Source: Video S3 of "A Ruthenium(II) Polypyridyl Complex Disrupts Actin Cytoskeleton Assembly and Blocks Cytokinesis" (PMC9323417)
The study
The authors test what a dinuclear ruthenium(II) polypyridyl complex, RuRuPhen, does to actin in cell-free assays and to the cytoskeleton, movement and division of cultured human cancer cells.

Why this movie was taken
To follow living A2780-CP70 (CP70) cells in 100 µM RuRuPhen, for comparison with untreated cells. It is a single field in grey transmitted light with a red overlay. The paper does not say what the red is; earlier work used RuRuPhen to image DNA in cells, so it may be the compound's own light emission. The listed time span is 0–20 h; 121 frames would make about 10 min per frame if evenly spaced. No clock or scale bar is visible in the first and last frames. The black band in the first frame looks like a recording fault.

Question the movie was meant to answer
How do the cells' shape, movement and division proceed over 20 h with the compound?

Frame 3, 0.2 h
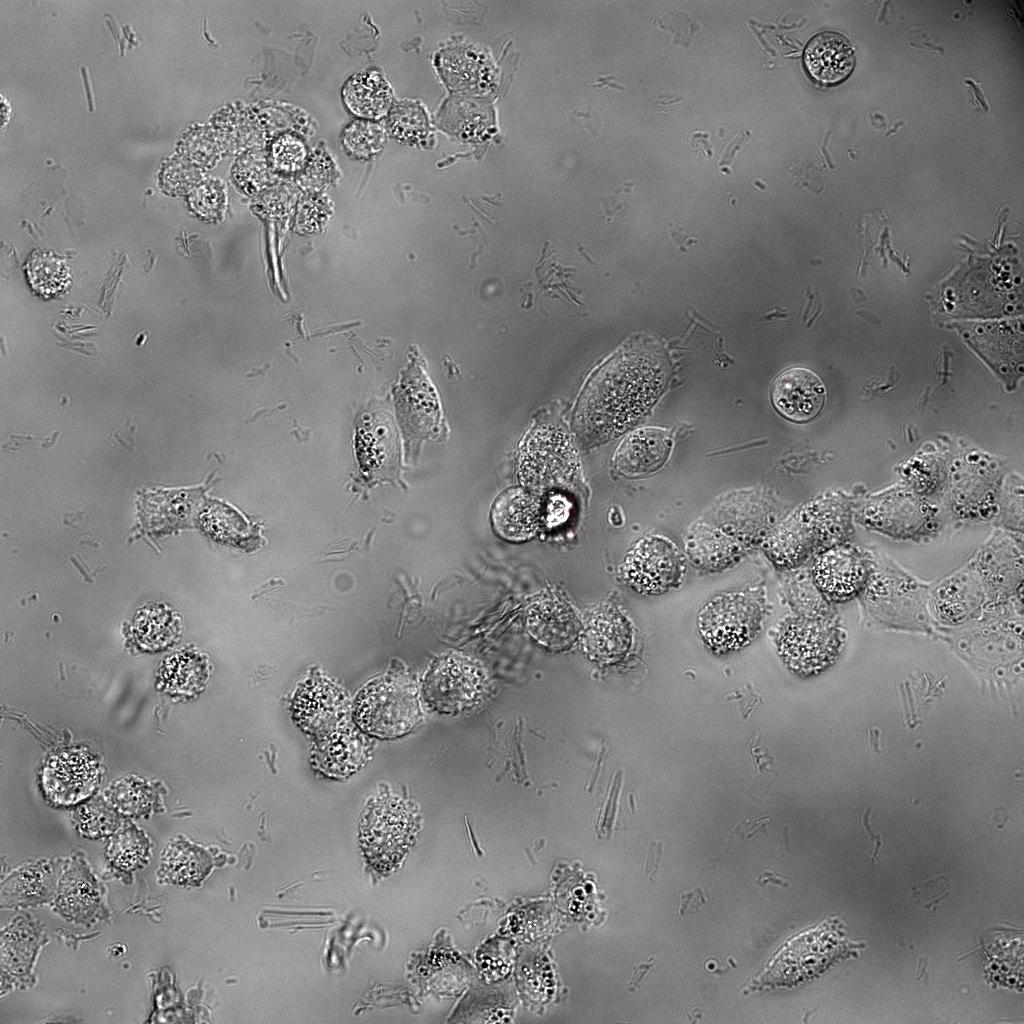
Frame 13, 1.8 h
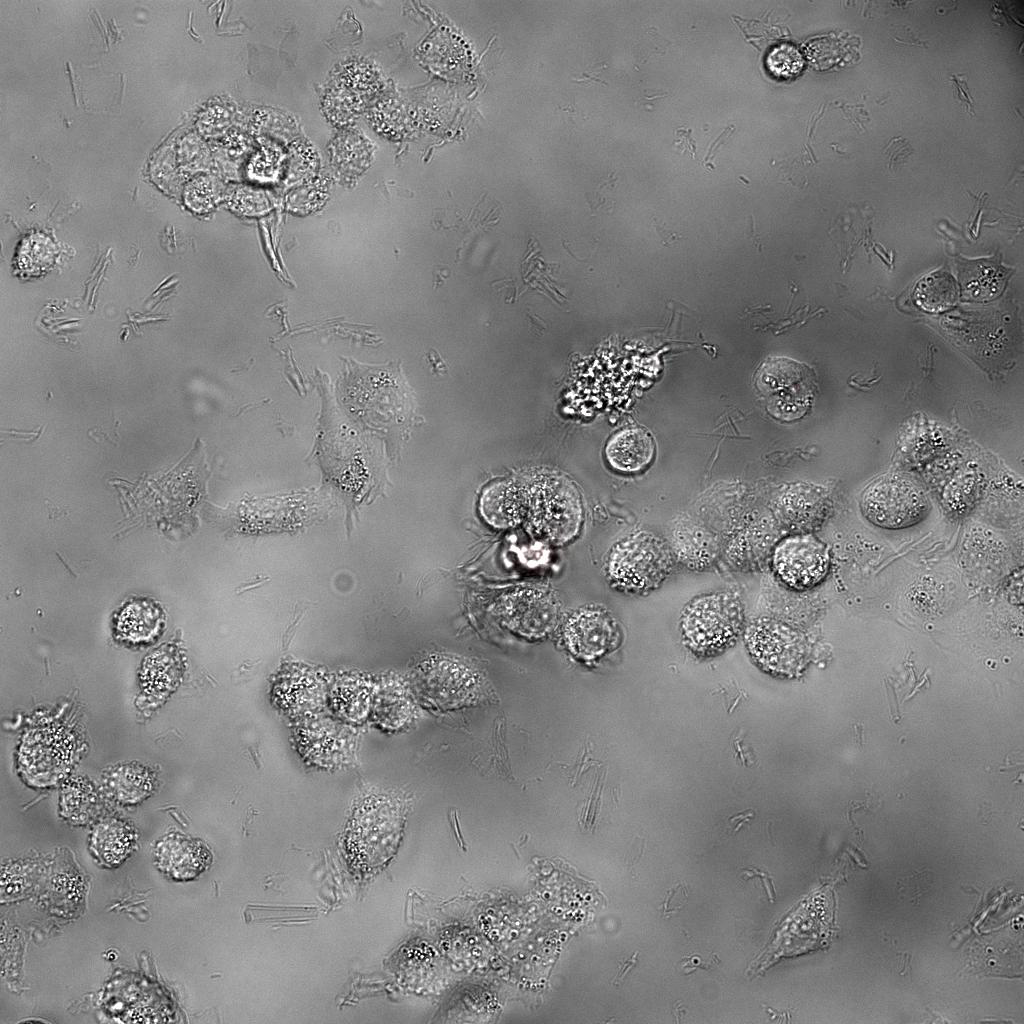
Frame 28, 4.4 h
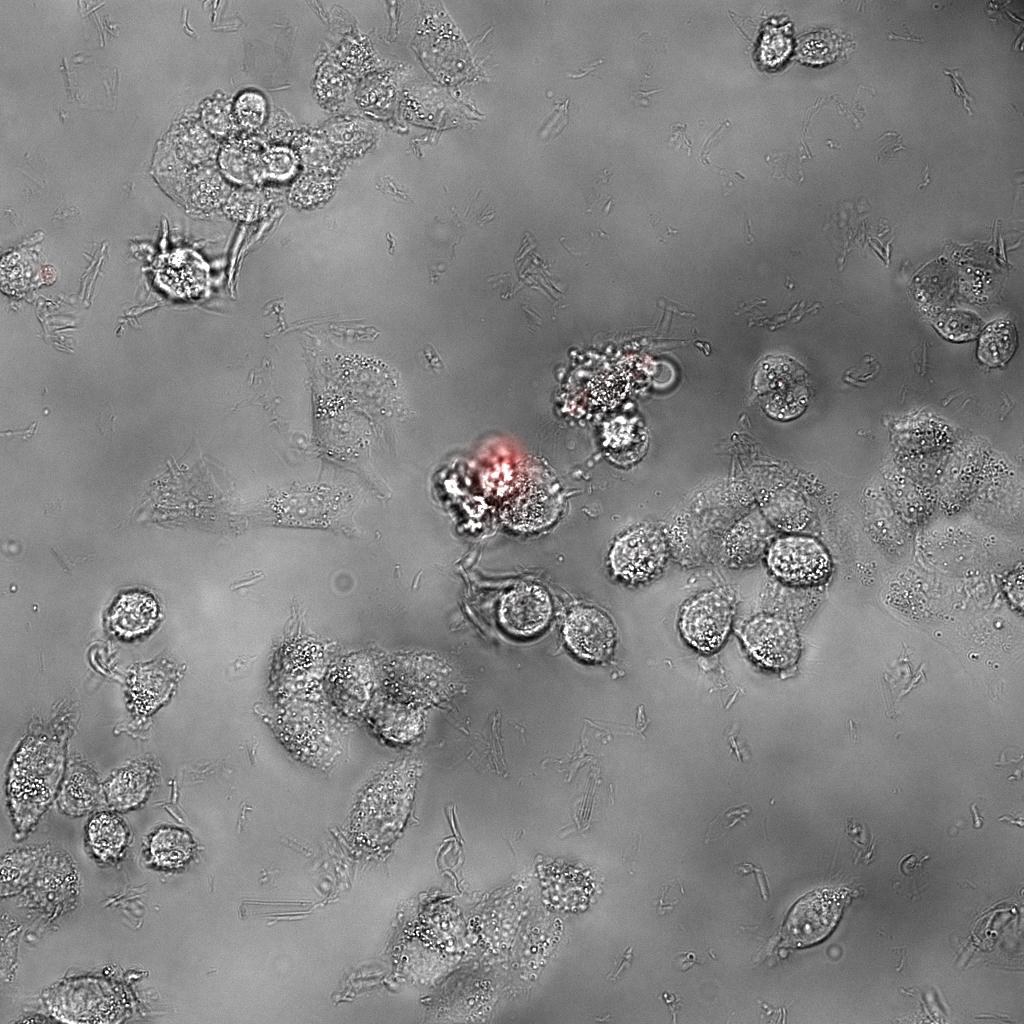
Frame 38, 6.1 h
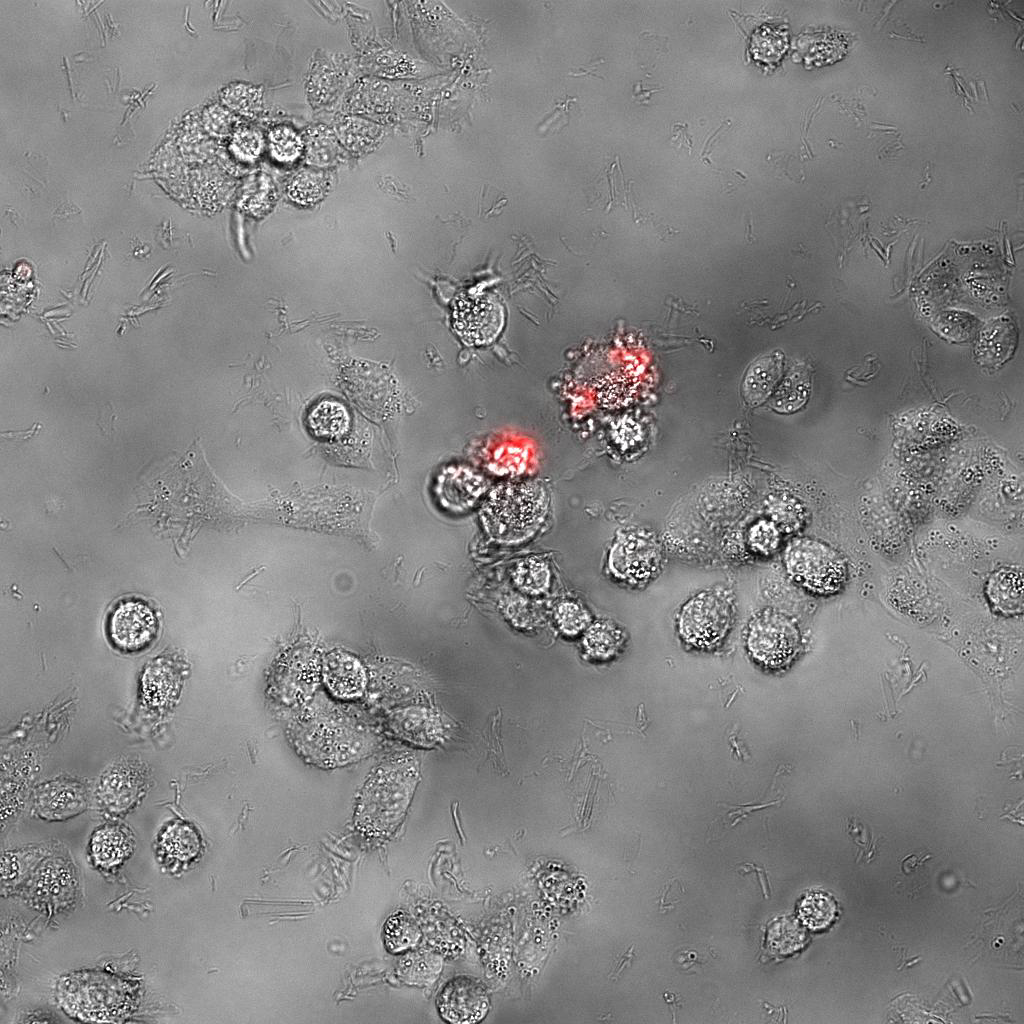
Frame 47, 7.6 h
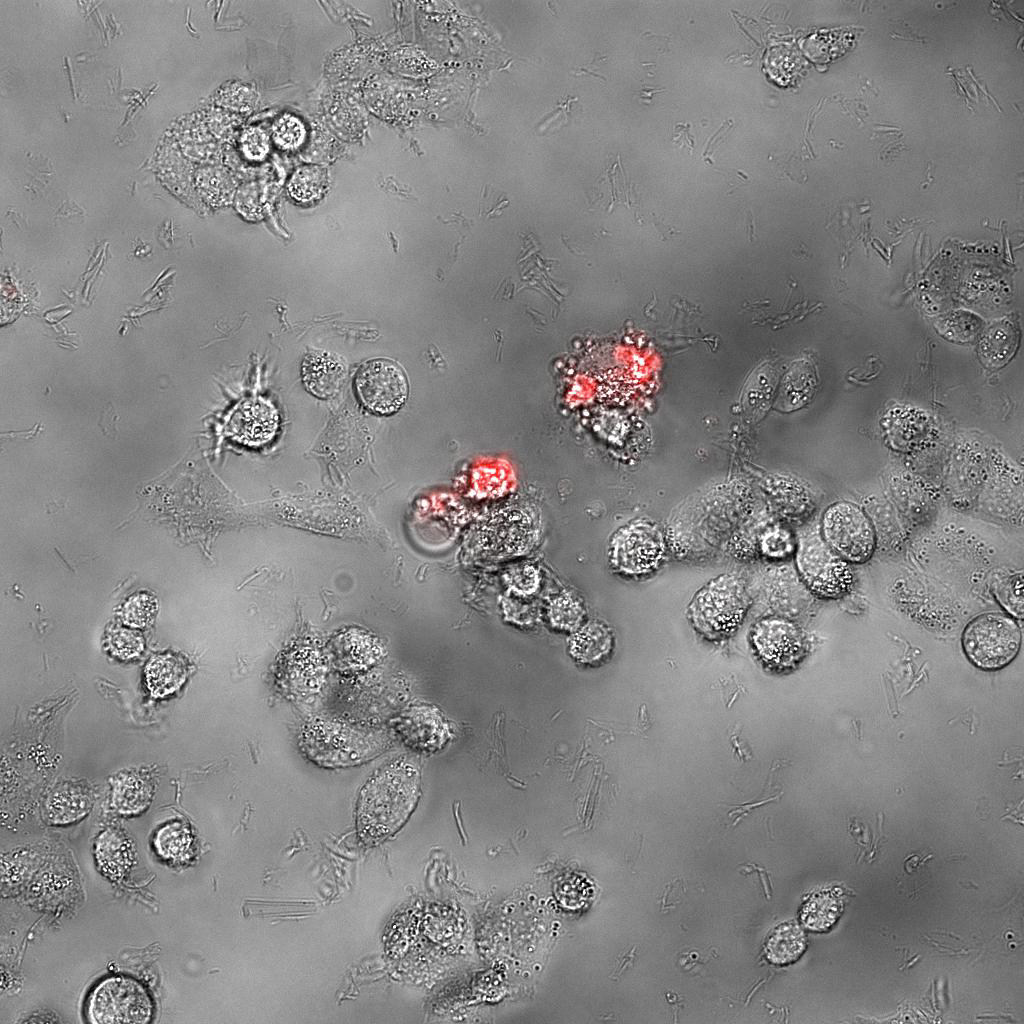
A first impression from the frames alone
Spreading seems to rise, then reverse: a hump that the start and end areas hide. Seen: several groups flatten into thin, broad shapes between about 1.7 and 6 h. The chain group and the left-hand pair are broadest near 3-5.7 h, and the upper-left cluster is a flat lobed sheet early on. From about 7 h the same groups break up into compact, separately outlined cells and stay that way to 20 h. The summary compared only start and end (33 to 36%), which would miss this. Inference: the cells may first attach and spread normally, then lose traction as compound builds up inside them or disturbs actin or adhesion. Divisions also turn flat cells into round ones, so some of the reversal may be mitotic rounding without respreading.

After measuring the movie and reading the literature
Three treated cells flatten, then shrink back
In one field of cancer cells, almost certainly drug-treated, 3 of 4 cells outlined by hand before any division flattened to about 1.5 to 2.3 times their starting area and then shrank back at different times, while the fourth only shrank and the ground covered by all cells showed no overall hump.

The test that would tie this to the compound, outlines of untreated cells that do not divide, was not done and cannot now be run. The finding is therefore narrow: 3 of 4 hand-outlined cells, chosen by eye in one field, flattened and then shrank.

The file has a fault. The frame labelled 0.0 h is a misplaced copy of frame 31, about 4.9 h. A comparison using it as the start would use a mid-movie state. Frame 3 is the real start.

The right cell of the left-hand pair went from 2264 to 5221 px by 6.7 h and ended at 2634. Its partner went 3008, 5575 (10.7 h), 3546. A cell at the tip of the lower group went 2531, 3909 (2.7 h), 1618 (9.8 h). All three changes exceed a 3-px outline error both ways, the third cell's rise only just. None is seen to divide in sampled frames. A fourth cell went from 4175 to 3090 px by 1.8 h, before it divided, so it did not rise.

Timing varies and there is no shared turn at 7 h. By eye, a right-hand sheet compacts only after about 12 h, one daughter stays flat to the end and about four cells are never broad. Whole-field masks rise without a hump; the lower and upper-left boxes show small ones, but the masks include debris.

Division contributes. Lower-right daughters stay compact for 14 h, yet together they cover about what their mother did at 1.8 h. One untreated pair respread within half an hour and doubled its mother's area, then dipped by 22%. The three cells here lost 36 to 59%.

The cause is untested. Gradual build-up fits poorly: the source reports near 950 uM inside cells at 1 h, with stress fibres mostly gone. A delayed effect on adhesion is plausible, since melanoma cells given the same compound keep vinculin spots at 1 h and have fewer by 24 h. Toxicity and ordinary fluctuation remain open.

The source already states that spreading is inhibited. Its Fig S6a shows treated cells at about 49, 43, 56, 41 and 41% spread at 1 to 20 h, with no rise between 1 and 5 h. What is left as new is only the earlier flattening of three cells. The useful points are the misplaced frame and the need to separate dividing from non-dividing tracks.

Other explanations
1. Mitotic rounding without respreading. For: divisions occur in the chain and lower right, and the lower-right pair stays compact f36-121; untreated daughters respread in about three frames. Against: R, L, T not seen to divide; and the lower-right daughters together cover about 3000 px, close to their mother at f12 (3090) though below her at f3 (4175), so little area was lost at that division. One pair per condition. Part of the group picture 0.6; all of it 0.1.
2. Ordinary shape fluctuation or recovery from handling. For: untreated cells also spread early, and the untreated pair dips 22%. Against: R, L, T lose more and do not recover by their last outline, except T's small rise. No untreated non-dividing outlines exist to settle it. 0.3 as main cause.
3. Early loss of myosin tension flattens cells, later actin loss shrinks them. For: early p-MLC2 fall. Against: untreated cells spread too; no marker. 0.15.
4. Toxicity or a failing field. For: two red, granular clusters that look dying, crystals, T round and bright. Against: R and L stay intact; authors report no apoptosis signalling or phototoxic response. 0.25.
5. Focus or display artefact. For: granules change from dark to bright between f3 and f18, brightness drifts. Against: R's ends move by tens of px past fixed debris. 0.05.
6. Misplaced frame 2: can mislead a start/end comparison, does not explain changes after f3.
Rivals can act together; these numbers are not exclusive.

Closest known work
PMC9890726 (opened in passages) is nearest: same compound, melanoma; actin loosened at 1 h, vinculin spots unchanged at 1 h and reduced at 24 h (caption p values 0.2 and 0.05, so modest), substantial late loss of cell size, recovery after washout. Differs: fixed cells, other cell type, no preceding rise in the passages seen.
PMC9323417 (source, opened): same cells and dose; fewer spread cells over time. Differs: binary score, no single-cell areas.
Left as new: only that three individual cells flattened before they shrank.
Not opened, openings only: PMC7614879 (respreading after mitosis), PMC8538513 and PMC9323615 (other Ru complexes and adhesion). PMC10947085 is the German edition. Searches were few and match titles and abstracts only.

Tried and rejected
Texture masks as a measure of area per cell: rejected, they take in crystals, halos and debris; my left-pair box also cut through the cells, so its failure to show R's rise is not evidence. Outlining chain and upper-left groups: dropped because of divisions and merging. s005 masks: relative cover falls 76 to 52% while absolute cover rises 68 to 93%, because the background reference fails as cells fill the field. Slow uptake as cause: poor fit to the paper's uptake data. Mitotic rounding as sole cause: rejected for R, L, T only. Not run, and no calls left: outlines of untreated non-dividing cells, blind repeat outlines, tracks of all cells.

